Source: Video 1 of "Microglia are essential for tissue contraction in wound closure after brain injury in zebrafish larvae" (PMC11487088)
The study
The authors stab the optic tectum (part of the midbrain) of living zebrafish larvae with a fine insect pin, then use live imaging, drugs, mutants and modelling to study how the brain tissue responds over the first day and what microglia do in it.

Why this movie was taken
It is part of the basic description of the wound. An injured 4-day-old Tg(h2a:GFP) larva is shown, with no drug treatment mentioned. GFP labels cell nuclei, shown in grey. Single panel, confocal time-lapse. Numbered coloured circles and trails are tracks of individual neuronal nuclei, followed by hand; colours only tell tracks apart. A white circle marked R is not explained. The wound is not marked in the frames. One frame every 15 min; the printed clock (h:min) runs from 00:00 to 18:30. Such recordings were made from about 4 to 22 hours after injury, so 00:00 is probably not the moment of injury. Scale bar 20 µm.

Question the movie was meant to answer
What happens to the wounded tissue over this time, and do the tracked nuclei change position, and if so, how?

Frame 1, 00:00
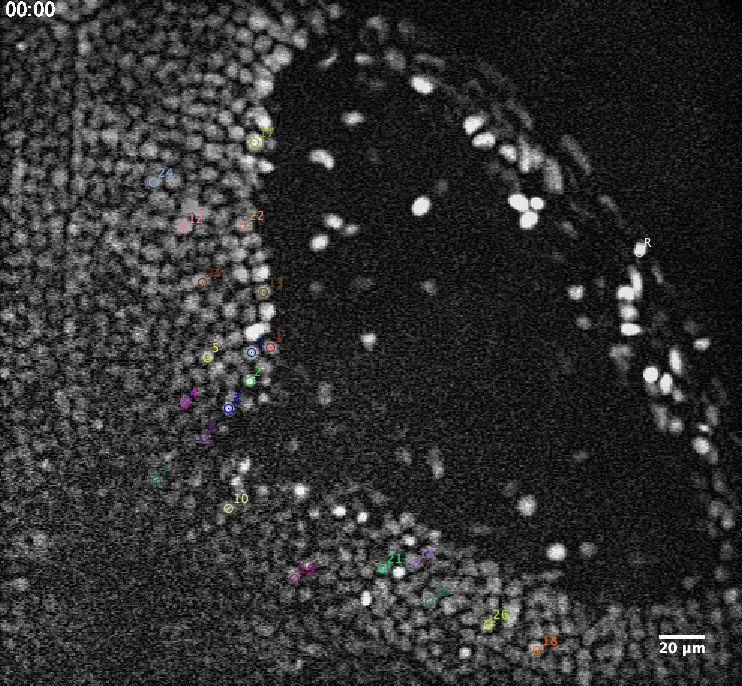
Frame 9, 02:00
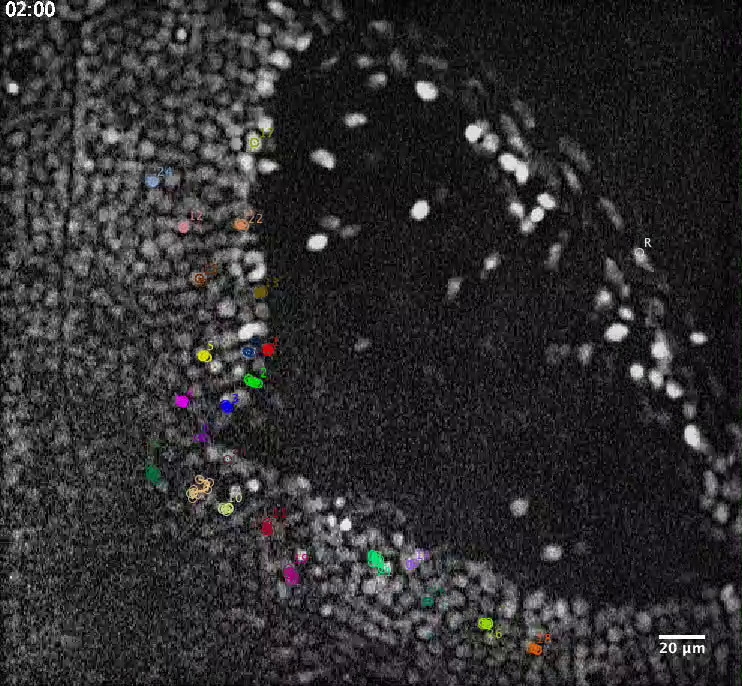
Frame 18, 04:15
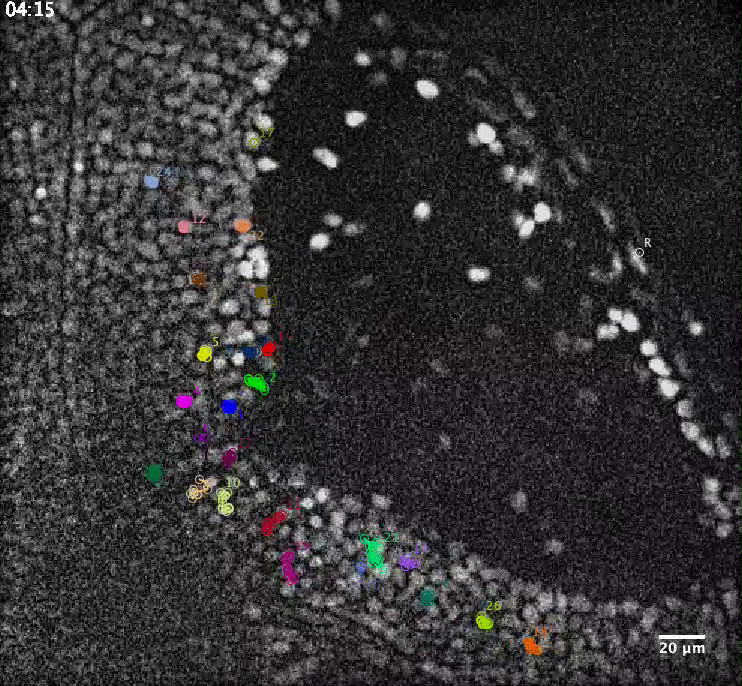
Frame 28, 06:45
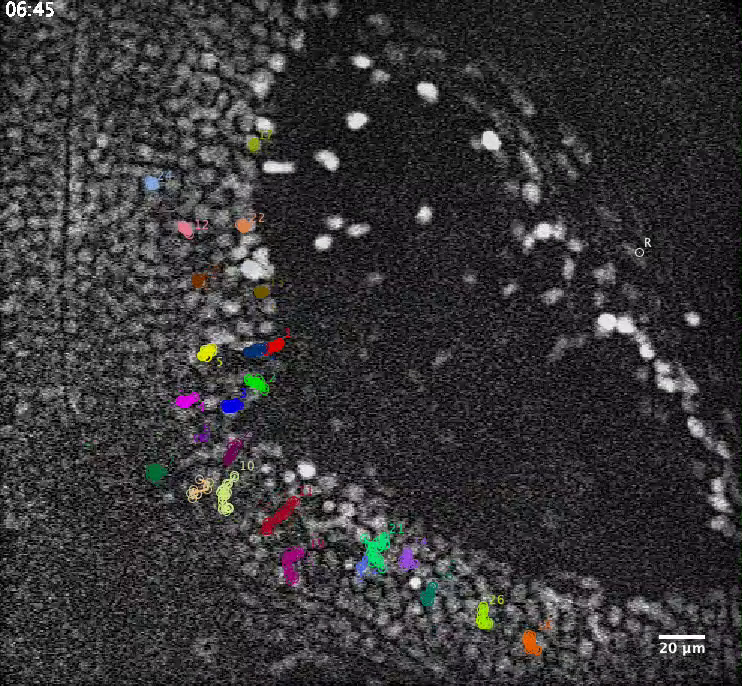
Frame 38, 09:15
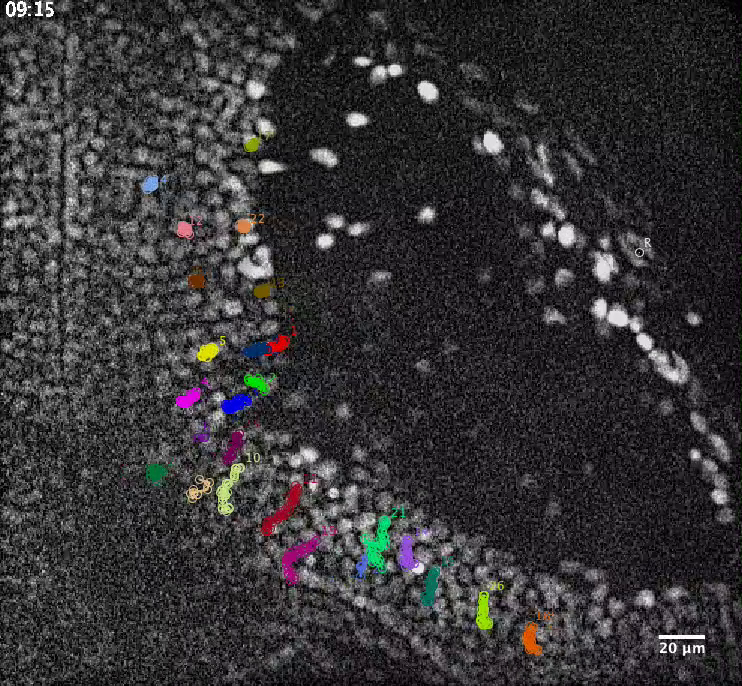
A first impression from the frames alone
The bright lateral cells end up inside their original line, as if the outer border were indented next to R. At 00:00 bright nuclei sit at R and in a column just caudal to it. From about 08:15 the bright cells near R lie mostly on its neuropil side, and at 18:30 the nearest bright ones are roughly 10-20 µm inward. The single-file row farther caudally keeps nearly the same line, and faint elongated covering nuclei still pass outside. If the same cells moved inward, the neuropil is shrinking from its lateral face as well as from the neuronal side. That would place the centre of contraction inside the neuropil and favour pull over push. Cell replacement could give the same picture.

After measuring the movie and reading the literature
Cells pile up beneath the brain's side edge
In one larva, the bright cells that seem to show the side of a healing fish midbrain being dented inward mostly reflect cells, probably microglia, gathering just under it; individual nuclei there do creep inward, but the outer contour did not end up further in.

What cannot be tested comes first: the bright nuclei have no identifying label here, the lateral surface is unlabelled, there is one focal plane, and no uninjured time-lapse is available. Everything below rests on one larva unless stated.

After a stab to the larval midbrain, neurons are drawn into the neuropil and the hole closes. The first reader saw bright cells on the far, lateral side end up deeper and asked whether the outer border was pulled in too.

The picture is partly there. Near R the median depth of bright signal moves about 7 µm inward, 15 to 22 µm, while the rows on either side do not deepen. Bright area there rises 2.4-fold, mostly at 10-30 µm depth, and the compact cluster is assembled around frames 30-34. Peak counts rise less, 7.3 to 9.0 per frame, so brightening or packing may add to the area. The starting column was already inside the line of covering nuclei.

The source paper shows the same accumulation in 11 of 11 larvae of this line and identifies such cells as microglia with other labels; Video 2 shows them filling the corresponding place. It also places the pull inside the neuropil, so that conclusion is already made.

Real inward movement exists but is small. Fourteen of 20 inner tracks near R sink, at 0.69 µm/h on average, fastest early. Contrary to my first account, outermost nuclei near R also sink, 8 of 8 tracks, by 0.4-3.4 µm each. Yet the contour they form ends no further in, and new nuclei appear outside it late. A 10-20 µm dent of the outer surface is therefore not supported; a shift of a few micrometres, or a change of plane, remains possible.

Inner nuclei also converge along the border: 20 of 28 rostral and 14 of 15 caudal tracks move toward R, while the outer layer shows no convergence. That could be contraction beneath the cover or microglia homing. Cause is untested.

Fig 2B draws a 24-hour neuropil outline inside the 4-hour one on the lateral face, about 14 µm by eye in one fish; the text mentions only caudal contraction and rostral dilation. It may be a true inset, a tracing difference, or regressing swelling, as another stab study reports. Video 2 shows a transient 5-8 µm recession and Video 4 none; a lasting inset appears in 0 of 2.

So accumulation is confirmed and known, a marked outer indentation is not supported, and a modest lateral inset stays open. A membrane-labelled neuropil with skin and microglia markers, in 3D, in injured and uninjured larvae, would settle it.

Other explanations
R1. True inward movement of the lateral face. For: 8 of 8 outer and 14 of 20 inner tracks near R go inward; Fig 2B draws the 24 hpi neuropil outline inside the 4 hpi outline on the lateral face by up to about 14 µm (by eye, one fish); V2 recedes transiently. Against: outer contour at R ends no further in; outer displacements are at most 3.4 µm per track; 0 of 2 other movies show a lasting inset. Probability of a modest neuropil inset here 0.35; of a dented outer surface of 10-20 µm 0.05; of a small outer inward shift of a few µm 0.20.

R2. Local contraction beneath the cover: submarginal nuclei drawn along the border toward the cluster, 20 of 28 rostral and 14 of 15 caudal tracks; a bright row also exists in the intact tectum (Fig 1C), so some may be resident. Against: homing microglia give the same result; the outer-layer comparison rests on 14-18 tracks; 8 rostral tracks go away from R; one larva. Probability 0.30 as a contributor.

R3. Regression of early bulge or oedema. For: PMC9503817 reports post-stab outflow peaking at 1 h and then disappearing in controls. Against: no receding contour at R. Probability 0.10.

R4. Tilt or focus change. For: single plane; outer layer shifts outward caudal to R while nuclei near R drift in. Against: local, and matches Fig 3C. Probability 0.20 as a contributor.

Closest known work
Nearest: PMC11487088 (source, opened). Same: accumulation and contraction toward superficial neuropil. Left over: small inward drift of nuclei at the lateral margin and their convergence along it, one larva, not described in the text; Fig 2B draws a lateral inset. PMC9503817 (Zou et al. 2022, passages opened): macrophages/microglia pack within about 30 µm of the stabbed larval midbrain surface and restrain outflow; swelling regresses after 1 h. Same: surface-near pile-up. Differs: sealing, not contraction; no neuropil outline tracked in the passages read. PMC11588848 (correction, search listing only): citations updated.

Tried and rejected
My first statement that the covering nuclei are unmoved was rejected: 8 of 8 outer tracks near R drift inward slightly. Time-reversed linking gave exact mirror values, so linking direction does not make the convergence; it does not test arrival of new cells. Automatic neuropil-edge measurement in the main movie was erratic. Phase correlation was a rough drift check only. Rostral outer contour too noisy. V2 edge limited by late drift and dim signal. First kymograph at R contaminated by the marker; later profiles mask it. Two searches gave no closer match than PMC9503817.

